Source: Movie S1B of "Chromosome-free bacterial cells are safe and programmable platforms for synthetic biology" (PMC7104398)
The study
The authors put the endonuclease I-CeuI under an inducible promoter in bacteria. I-CeuI recognises a 26-bp sequence found in 23S rRNA genes, at seven sites in the E. coli chromosome. They test whether making several double-stranded breaks this way can be used to remove the native chromosome, and what the cells can still do afterwards.

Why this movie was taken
It is the control for a paired movie (S1A) of E. coli carrying the I-CeuI gene. The cells here are E. coli lacking I-CeuI (I-CeuI-). They were stained with 100 µM DAPI, a DNA dye (blue) that marks the nucleoid DNA, then fixed in place on an agar slide and filmed by fluorescence microscopy. There is a single panel showing only the blue channel. The methods state one frame every 15 min for about 24 h for the videos in general; this file has 77 frames, with no printed clock or scale bar, so its exact duration is unsure.

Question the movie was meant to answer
In cells without I-CeuI, how does the DAPI fluorescence of the nucleoid DNA behave over the filming period?

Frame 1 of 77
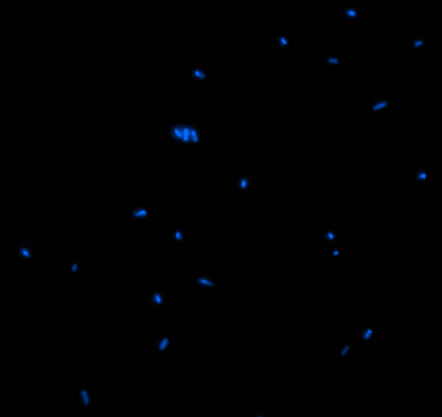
Each E. coli cell here carries its genome as a nucleoid, a single circular chromosome of about 4.6 Mb, supercoiled and folded by nucleoid-associated proteins into the middle of the cell without a membrane. DAPI binds the minor groove of AT-rich DNA and brightens strongly when bound, so its signal reports how much DNA a cell holds, how compact it is and how much dye got in. These cells lack I-CeuI, so nothing should cut the seven 23S rRNA gene sites. In E. coli, RecBCD degrades DNA from unrepaired double-strand ends; with the chromosome uncut, that route to DNA loss should stay closed. The control therefore asks whether nucleoid signal persists without the nuclease, and how much bleaching, dye loss or growth alters it.

At the start, about twenty scattered cells or small groups all hold DNA. Some nucleoids are compact and bright, others fill dim rods more evenly, probably reflecting differences in dye uptake, DNA content or focus. A few have two lobes, as expected of replicated chromosomes separating, though one frame cannot show segregation under way. One cluster holds at least three bright nucleoids side by side, perhaps sister cells. Whether any cell is growing cannot yet be judged, and DAPI at 100 µM may itself hinder replication.

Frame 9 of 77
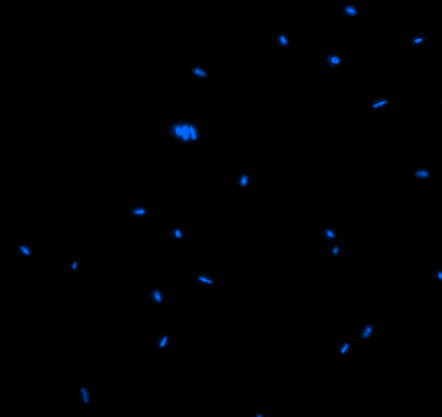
Nearly every E. coli cell gains DAPI signal over this interval, while its nucleoid changes shape in its own way. Summed over the nucleoids, the displayed signal rises by about 30%, and 18 of 20 isolated ones brighten. In some the DNA looks spread: a two-lobed nucleoid becomes a single, more even rod, and a compact one near the edge fills its cell. Neither loses total signal, so this is redistribution or a change of viewing angle and not DNA loss, and it gives no support to my suggestion of separating chromosomes. In others signal concentrates: a dim rod becomes a bright compact mass by about frame 4 and stays so, several elongated nucleoids narrow into brighter axial lines, and the clustered cells fill out. One small nucleoid swings to a new angle between frames 6 and 9, so at least that cell seems loose enough to turn.

A shared gain argues against net bleaching or DNA loss. Probably DAPI is still entering and binding, with changed packing, cell tilt or focus reshaping single nucleoids. No cell visibly divides. If frames are 15 min apart, this covers about 2 h, enough for several divisions in rich medium, so growth is probably arrested by DAPI, illumination or poor nutrients.

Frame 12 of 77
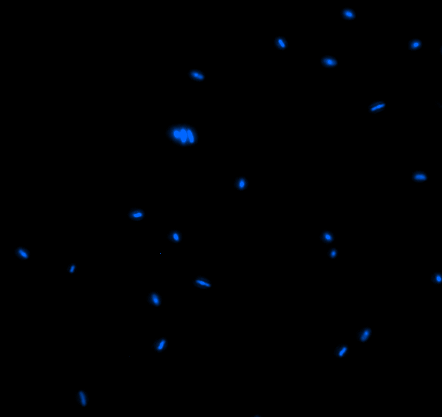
Nearly every E. coli cell keeps its DNA in the same arrangement over this interval, but one loses its compact appearance abruptly. That nucleoid, an intense rounded mass through frame 10, appears by frame 11 as a dimmer, longer rod with a brighter centre, and stays that way in frame 12, although its total signal falls by only about 7%. The small nucleoid that had been turning lies as a thin line in frames 9 and 10, tilts by frame 11 and becomes a rounder spot with a halo by frame 12.

Jumps this fast in single cells, among steady neighbours and with little loss of total signal, suggest that loosely held cells are tilting or rolling: an upright rod stacks its DNA along the viewing axis and looks compact and bright, then dims and lengthens when it lies flat. The swinging of the small nucleoid shows such movement most directly. Rapid decompaction remains possible for the first cell, but orientation and focus now deserve more weight than supercoiling or protein packing.

The three clustered nucleoids stay bright and distinct, and no cell loses its signal, consistent with uncut chromosomes. None visibly divides, so growth still appears arrested.

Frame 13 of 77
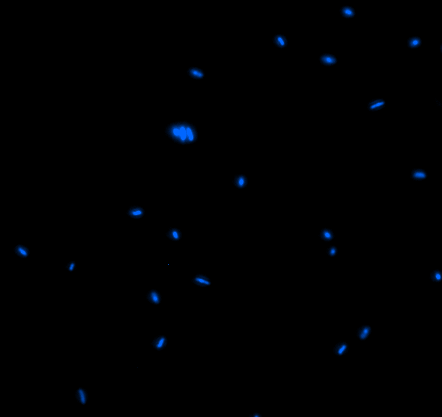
The E. coli nucleoids did not visibly change over this interval. Each cell keeps its DNA signal, shape and orientation, including the three bright neighbours in the cluster and the two long cells with thin axial nucleoids. All the cells shift together by the same small amount, which is stage drift rather than swimming or growth pushing them apart, and the DNA now showing at the lower edge came into view with that shift.

Because the cells hold their positions and angles relative to one another, most seem well anchored. The tilting I proposed for the abrupt changes around frames 10 to 12 would therefore have to be occasional slips by single cells, and this frame does not settle it against nucleoid decompaction. Stable signal over one interval fits intact chromosomes with little bleaching per exposure, but it is too short to rule out slow DNA or dye loss. There is still no sign of division.

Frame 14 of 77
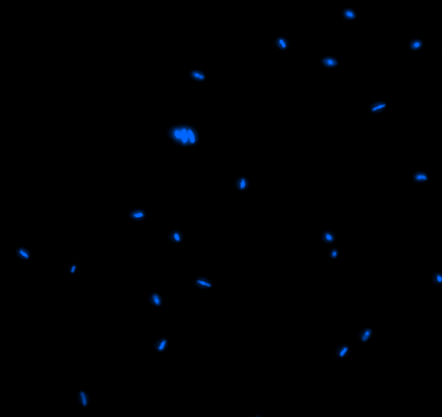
The E. coli cells again hold their DNA with almost no change. Every nucleoid that stays in the field keeps its signal, and the bright cluster, the thin axial nucleoids and the dim, evenly filled rod all look as they did one frame earlier. The cells shift together by the same small amount, so the DNA at the lower edge slips almost out of view through stage drift and not because a cell lost its chromosome.

The nucleoid of the single cell nearest the cluster looks slightly more tapered toward one end. That is about the size of a focus or tilt difference, so it is not evidence of segregation or decompaction.

A second quiet interval suggests that the abrupt changes around frames 10 to 12 were isolated events in individual cells, not the start of a population-wide response. Persistent signal is consistent with uncut chromosomes and little bleaching per exposure, although it cannot show whether the DNA is intact or the cells are alive. No cell divides.

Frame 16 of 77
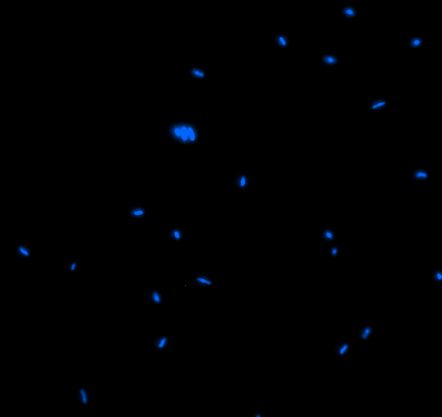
The E. coli cells hold their DNA with little reorganisation. The cluster still shows its separate bright nucleoids, the two long cells keep thin axial ones, and the large dim rod neither fades nor clearly brightens. The nucleoid near the field's edge that had spread early on now draws into a sharper, brighter axial line, so its spreading was reversible and not decay of the DNA. Several nucleoids look slightly more notched, with a fainter, wider halo, in frame 16. Because this is small and appears in many cells at once, a shared focus shift is more likely than chromosomes beginning to segregate.

The DNA at the lower edge returns as the whole field drifts, so that cell had not lost its chromosome. The sharp speck beside one axial nucleoid is smaller than anything the optics could resolve, so it is a camera spot and not released DNA.

The early gain in DAPI signal has stopped, with the total steady to within about 2% since frame 13. This is consistent with dye binding having levelled off in arrested cells whose chromosomes stay uncut. No cell elongates or divides.

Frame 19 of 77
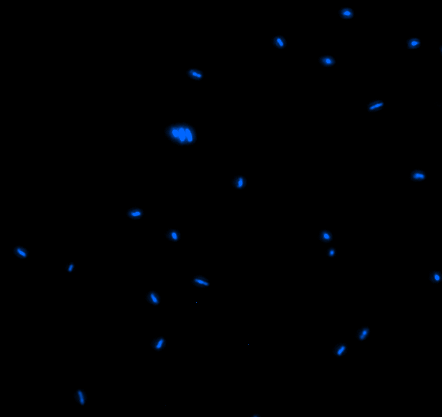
The E. coli cells still hold all their DNA, and only one nucleoid changes noticeably. In the cell just below the nearer of the two long cells with axial nucleoids, the DNA goes from a broad oval to a narrower, slanted rod by frame 18 and stays that way in frame 19. Its axis swings by about 8 degrees in the same step and its total signal is unchanged. A cell that turned or rolled slightly explains both best, although condensation of the DNA along the cell axis, perhaps as DAPI binding or loss of normal activity altered its packing, is still possible. Its neighbours keep their shapes, which makes a field-wide focus shift less likely.

The clustered nucleoids stay separate and bright, and the dim rod persists. No nucleoid loses signal abruptly, so nothing suggests DNA release. The control still shows persistent nucleoid signal without division, consistent with uncut chromosomes in arrested cells.

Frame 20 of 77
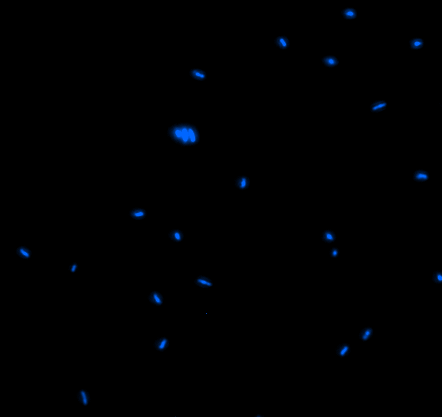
The E. coli cells hold their DNA unchanged over this interval. The clustered nucleoids remain separate and equally bright, the dim, evenly filled rod neither fades nor brightens, and all the cells shift together with the stage, which carries one cell partly out at the field's edge without any loss of its DNA.

The nucleoid that narrowed by frame 18 stays narrow and slanted, so that change was not a one-frame flicker. Its persistence fits either a lasting repacking of the DNA or a cell that rolled and settled, and does not separate the two. The nearer long cell's axial nucleoid looks slightly thicker at its middle, but the difference is too small to call a reorganisation.

Steady signal without elongation or division still fits arrested cells with uncut chromosomes and little bleaching per exposure, though DAPI would also label DNA in dead cells.

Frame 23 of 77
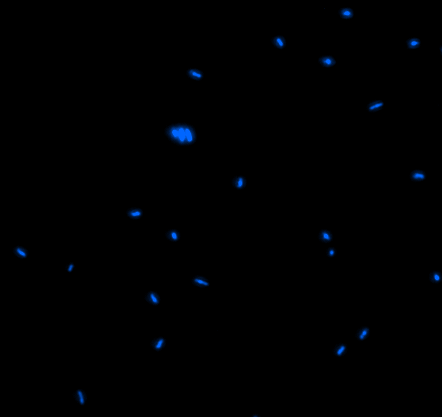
The E. coli cells keep their DNA in the same arrangement over these three frames, with no nucleoid lost, split or clearly repacked. The nucleoid that narrowed by frame 18 is still a slanted rod, and the slight central thickening in the nearer long cell has not grown into a reorganisation. The cell at the field's edge comes fully back into view with its DNA.

The dim nucleoids are the more telling evidence here. The brightest ones, including those in the cluster, saturate the image, so my earlier "equally bright" could hide a modest loss of DNA or dye. The dim rods have no such ceiling: the large one holds its peak, while the small one has slipped by about 5%. Across the field the signal falls by about 2% in three frames and stands about 6% below its level at frame 13. The DAPI signal has therefore begun a slow, shared decline, as expected of gradual bleaching or dye loss and too gentle to suggest runaway chromosome digestion. If frames are 15 min apart, about 5.5 h have passed without a visible division, so growth arrest remains the likely state.

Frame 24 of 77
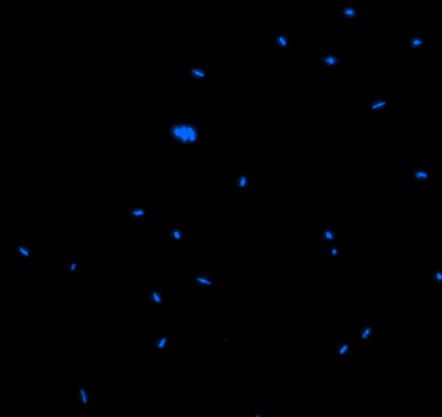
The E. coli cells hold their DNA in the same arrangement, with no nucleoid lost, divided or clearly repacked. All the cells shift together, which carries one partly past the field's edge and brings slightly more DNA into view at the lower edge. No nucleoid dims abruptly, so nothing suggests DNA release.

In the single cell just above the cluster, the nucleoid looks slightly more notched and sits toward one end of a faint, wider halo. The halo may be weak DAPI signal from the cytoplasm, where the dye can bind RNA less brightly, or out-of-focus light from the nucleoid. The notch is too small to count as segregation.

The dim, unsaturated rods show no measurable further loss over this one interval, which remains consistent with uncut chromosomes and little bleaching per exposure. No cell elongates or divides, so arrest remains likely, but DAPI cannot show whether these cells are alive.

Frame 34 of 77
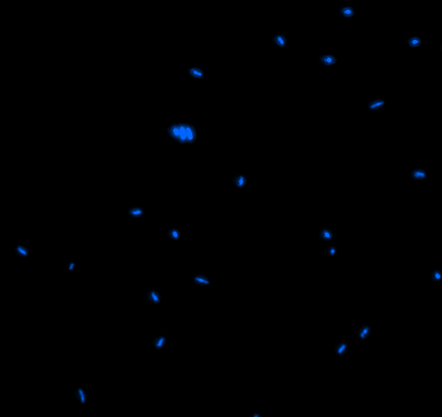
The E. coli cells all keep their nucleoids over this longer interval, but their DAPI signal declines slowly. Summed over the field it falls by about 7%, and 19 of 20 isolated nucleoids lose a little. In the cluster, the bright cores shrink and dark gaps open gradually between the three neighbours, while each keeps its place and angle. They were already separate cells, so this is not segregation; a small loss of signal shrinks the saturated area in just this way. The small dim rod loses about 6% of its peak, whereas the tiny round nucleoid and the large dim rod hold theirs.

Slow bleaching or dye leaving the DNA is the likeliest cause. The faint halos fade with the cores and do not gain, so these frames give no sign of dye collecting in the cytoplasm. Chromosome degradation is less likely, since the loss is gradual and widely shared and no nucleoid fragments or disappears.

No cell elongates or divides, about 8 h in at 15 min per frame, so arrest still fits.

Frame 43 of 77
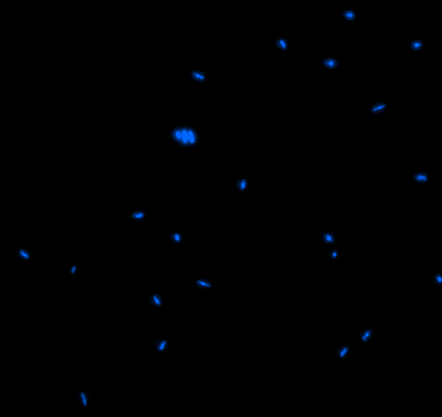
The E. coli cells keep every chromosome in place over this interval, and their nucleoids keep their arrangement. The three clustered nucleoids remain separate, and the small dim rod and tiny round nucleoid are still easily seen. DAPI signal slips by only about 3% more, mostly in the bright cores. That suits gradual bleaching or dye loss better than runaway RecBCD digestion; in irradiated E. coli lacking RecA, uncontrolled degradation left about 84% of cells without DAPI signal within 90 min [PMC5592934].

The faint halos widen around every cell at once from frame 38 to frame 41, then tighten again at frame 42. Both steps are abrupt and add or remove about the same amount at all unsaturated brightness levels, so they are a change in the recorded background and not dye moving into the cytoplasm, cells swelling or DNA changing. The DNA at the lower edge leaves view because the whole field drifts.

No cell elongates or divides by about 10.5 h, if frames are 15 min apart. Persistent nucleoids fit uncut chromosomes in arrested cells, but DAPI cannot tell whether those cells are still alive.

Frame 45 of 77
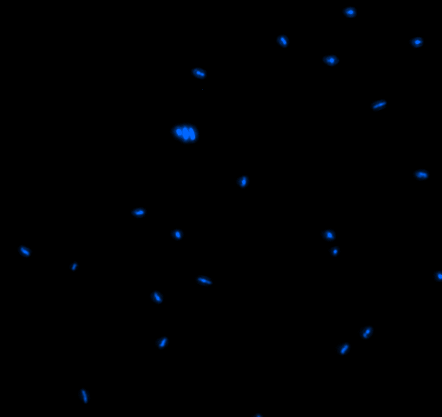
The E. coli cells keep their chromosomes in place, with no nucleoid lost, split or clearly repacked. The two-lobed nucleoids are the useful ones to watch: in the single cell just above the cluster, and in one of the pair of neighbours toward the lower edge, the lobes stay joined at the same spacing. In growing E. coli, replicated chromosomes would usually move apart noticeably over about half an hour, the likely length of this interval. The lobes are therefore probably a fixed fold of an arrested nucleoid, or two copies stalled before separation; DAPI cannot tell these apart.

The clustered nucleoids and the small dim rod show no clear further fading, and the halos do not change. Stage drift returns the DNA at the lower edge, so that cell also kept its chromosome. Persistent signal remains consistent with uncut DNA, about 11 h in at 15 min per frame.

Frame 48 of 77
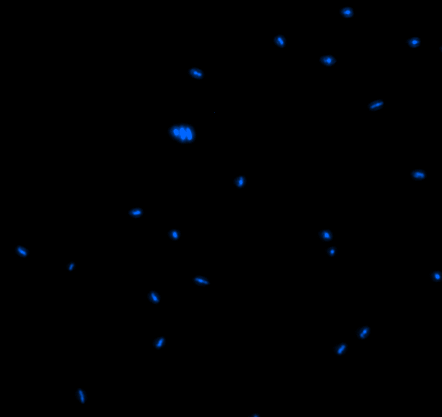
The E. coli cells keep their chromosomes in place, and no nucleoid is lost, split or clearly repacked. The lobes in the single cell just above the cluster, and in the neighbour pair toward the lower edge, are still joined at the same spacing. That is another three frames without segregation, which adds to the case for a fixed fold or stalled copies in arrested cells. The three clustered nucleoids keep their separate bright cores, although their saturated area is slightly smaller. The small dim rod is about 3% fainter at its peak, and the farther long cell's axial nucleoid about 4 to 5%, in line with the slow decline seen since about frame 13 and too little to suggest loss of chromosomes.

The halos do not change, so the dimming of the cores is not matched by any visible spread of dye through the cell. No nucleoid dims abruptly, so nothing suggests released DNA. Nearly 12 h in, at 15 min per frame, persistent signal still fits uncut chromosomes and slow bleaching or dye loss, though it cannot show viability.

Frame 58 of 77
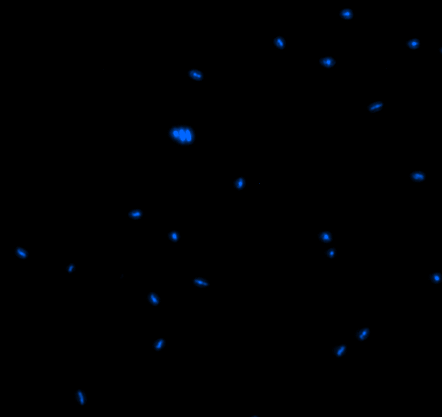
The E. coli cells keep every chromosome in place over this longer interval, with no nucleoid lost, fragmented or separated. The two-lobed nucleoids, in the cell above the cluster and in the neighbour pair, stay joined at the same spacing for another ten frames, about 2.5 h at 15 min per frame. A segregation merely slower than normal now looks less likely than a stalled or fixed arrangement in arrested cells.

The cores of several unsaturated nucleoids, including the farther axial one and the lower cell of the neighbour pair, lose about 9% of their peak DAPI signal, while the large dim rod loses none. The halos barely change. Slow bleaching or dye loss therefore fits better than a focus shift, which should widen the halos, and the gentle, graded loss does not resemble cells being emptied by DNA digestion. The DNA at the lower edge nearly leaves view through stage drift.

A very faint patch becomes just detectable near the small dim rod, where nothing was visible before. No neighbouring nucleoid loses signal abruptly, so it is not obviously DNA that has escaped from a cell.

About 14 h in, the persistent signal fits uncut chromosomes, alive or dead.

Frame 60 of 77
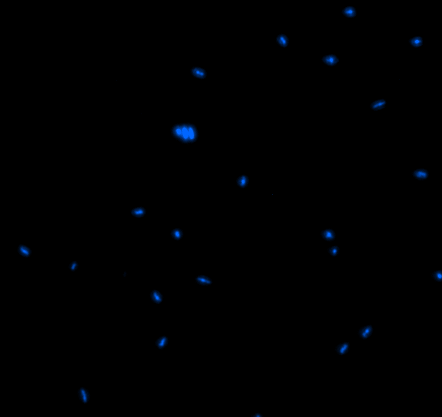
The E. coli cells keep their chromosomes in place, with no nucleoid lost, fragmented or separated over these two frames. The lobes in the cell above the cluster look a touch sharper, but their spacing is unchanged. The core of the roundest nucleoid in the cluster looks slightly smaller while its two neighbours stay bright. Both differences are too small to show repacking or DNA loss, and the halos do not change.

The DNA at the lower edge returns as the field drifts, so that cell also retained its chromosome. The very faint patch near the small dim rod is slightly stronger, and no nucleoid dims abruptly to account for it, so DNA leaving a broken cell has no support here.

Nearly 15 h in, at 15 min per frame, the small dim rod has lost a few percent of its peak and still holds most of its signal. This fits uncut chromosomes with slow bleaching or dye loss, in cells that show no growth or division.

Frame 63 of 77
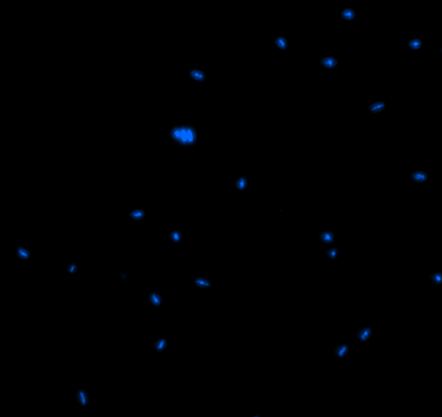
The E. coli cells keep their chromosomes in place, with no nucleoid lost, fragmented or separated. The two-lobed nucleoids keep their spacing, so the arrangement still looks stalled or fixed. In the cluster, the core of the roundest nucleoid looks a little smaller and less regular while its neighbours stay bright. As it is probably the least saturated of the three, it would show slow dye loss first. The halos become clearer around every cell in one step at frame 61, by about the same amount at all but the brightest levels, which is a rise in the recorded background and not dye entering the cytoplasm.

The faint patch near the small dim rod stays fixed relative to the cells. It was already gaining signal slowly before the background rose, and it continues to do so. It could be a cell or ghost taking up DAPI late, a cell coming into focus or dye collecting on debris. No nearby nucleoid empties, so it is not a chromosome on the move.

About 15.5 h in, at 15 min per frame, persistent signal still fits uncut chromosomes in cells that neither grow nor divide.

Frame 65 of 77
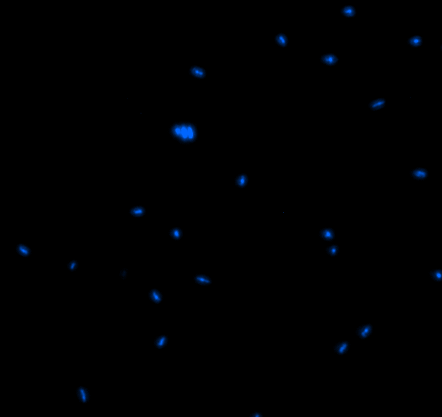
The E. coli cells keep their chromosomes in place, and no nucleoid is visibly lost, fragmented, separated or repacked over these two frames. The roundest nucleoid in the cluster keeps a core of about the same size, so the slight shrinkage noted at frame 63 has not become progressive DNA loss. The small dim rod is marginally fainter, in line with the slow decline of DAPI signal seen in most cells. Slow bleaching or dye loss explains that, and RecBCD digestion has no support here.

The faint patch near that rod stays fixed among the cells and is still gaining signal, with the background now steady, so it looks fuller and more even. That favours something slowly binding DAPI or coming into focus, but it remains too weak to tell a poorly stained cell or ghost from debris. Stage drift brings the DNA at the lower edge further into view, showing that this cell also still holds DNA.

About 16 h in, at 15 min per frame, persistent signal without growth or division still fits uncut chromosomes in arrested cells, whether living or dead.

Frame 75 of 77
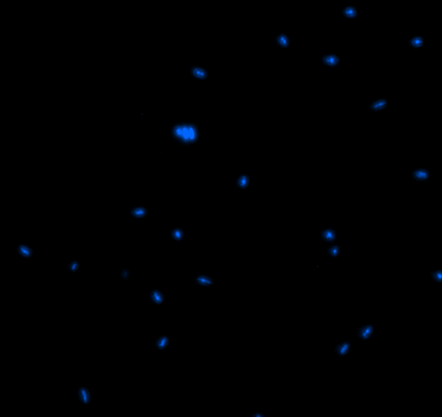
The E. coli cells keep every chromosome in place over this longer interval, and no nucleoid is lost, fragmented, separated or clearly repacked. Many isolated nucleoids, including the axial ones and the small dim rod, have slightly dimmer cores, by about 3 to 8% at the peak, while saturation would hide a similar loss in the three clustered ones. The halos look wider, but the added light is about equal at all low brightness levels, so a slowly rising background is likelier than dye spreading through the cells. Slow bleaching or dye loss explains the fading cores best. A shared decline does not by itself exclude DNA degradation, because in irradiated wild-type E. coli RecBCD-dependent loss is uniform and leaves under 1% of cells without DAPI signal [PMC5592934], but with no cutting enzyme here nothing calls for it.

The faint patch near the small dim rod brightens further, by more than the background does. A poorly stained cell or ghost slowly taking up DAPI is a reasonable guess; debris or a cell moving into focus remains possible.

The lobes in the cell above the cluster are still joined, about 18.5 h in at 15 min per frame. Persistent signal without growth or division still fits uncut chromosomes in arrested or dead cells.

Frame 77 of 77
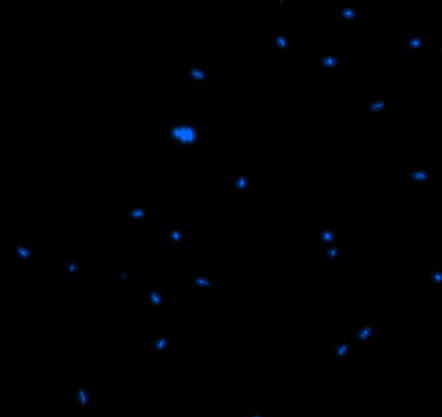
The E. coli cells end the movie with their chromosomes in place. No nucleoid is lost, fragmented, separated or clearly repacked over these last two frames, and the lobes in the cell above the cluster stay joined. The halos look marginally wider as the recorded background creeps up. The faint patch near the small dim rod holds level over these two frames after brightening slowly since about frame 50; so short a pause does not argue against a cell or ghost slowly taking up DAPI. The DNA at the lower edge slips partly out of view through stage drift.

Across about 19 h, if frames are 15 min apart, nucleoid signal in this control rises by about a third until frame 13 and then fades slowly, by about 20% at frame 60, which leaves the total close to where it began. Core peaks dim slightly more after that. Bleaching and dye loss alone therefore do not erase the signal under these conditions, as expected if chromosomes stay uncut without I-CeuI. Saturation in the brightest nucleoids could hide modest losses, and DAPI cannot show whether the DNA is unbroken or these non-dividing cells are alive.

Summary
Each E. coli cell folds its chromosome into a nucleoid, and DAPI bound to that DNA reports its amount, packing and dye access. Without I-CeuI, nothing should cut the 23S rRNA genes and give RecBCD new double-strand ends to digest. Times here assume 15 min per frame. During the first 3 h (frames 1 to 13), all 20 isolated nucleoids that could be followed gained DAPI signal, and the total rose by about a third. Meanwhile single nucleoids narrowed, spread or changed abruptly, and one swung to new angles, so cell turning as well as dye entry, repacking and focus contributed. The signal then levelled off and declined slowly, to about 20% below its peak by frame 60, and core peaks dimmed slightly further by frame 77. Halos that widened at frames 38 to 41 and again from frame 61 followed steps in the recorded background, not the cells. Every cell that stayed in view kept its nucleoid to the end, about 19 h. None visibly grew or divided, so the cells were probably arrested or dead.

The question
In cells without I-CeuI, nucleoid DAPI signal persists throughout filming. It rises by about a third to frame 13, then falls back gradually. At frame 60, before the background steps up for good, the total is about 7% above its start; half of the isolated nucleoids are above their starting level and half below, the largest loss being about 25%. There is thus no net loss overall, and bleaching and dye loss alone do not erase the signal here. The size of the decline is answered only approximately, because bright nucleoids saturate and the background changes. In the paired movie of I-CeuI+ cells, the displayed signal falls to about 30% of its start by frame 28, a clear contrast, although matched exposure and display cannot be confirmed. The movie cannot show that the DNA is unbroken or the cells are alive.

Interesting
First, several dim nucleoids brightened strongly by frame 13, and the lower cell of the neighbour pair gained nearly threefold. DAPI may have entered slowly past the outer membrane and efflux pumps, or compacted the DNA. The change is clear, its cause uncertain. An efflux mutant, lower DAPI doses and a HU-GFP nucleoid marker would help separate these.

Second, two-lobed nucleoids in the cell above the cluster and in the neighbour pair stayed joined for hours without their lobes moving apart. In the neighbour pair the lobes blurred into one rod around frames 7 to 11 and then returned, so the view of the cell matters. They could be copies stalled before segregation or one folded chromosome. I am fairly sure that they did not separate, not of copy number. Labelled origin and terminus loci, with and without DAPI, would test this.

Third, a faint patch near the small dim rod appeared at about frame 50 and brightened until about frame 75, partly while the background was steady and the other nucleoids were fading. It could be a cell or ghost admitting DAPI late, dye on debris or a cell coming into focus. Confidence in the rise is high, in its identity low. Phase contrast, a membrane marker and propidium iodide would distinguish them.

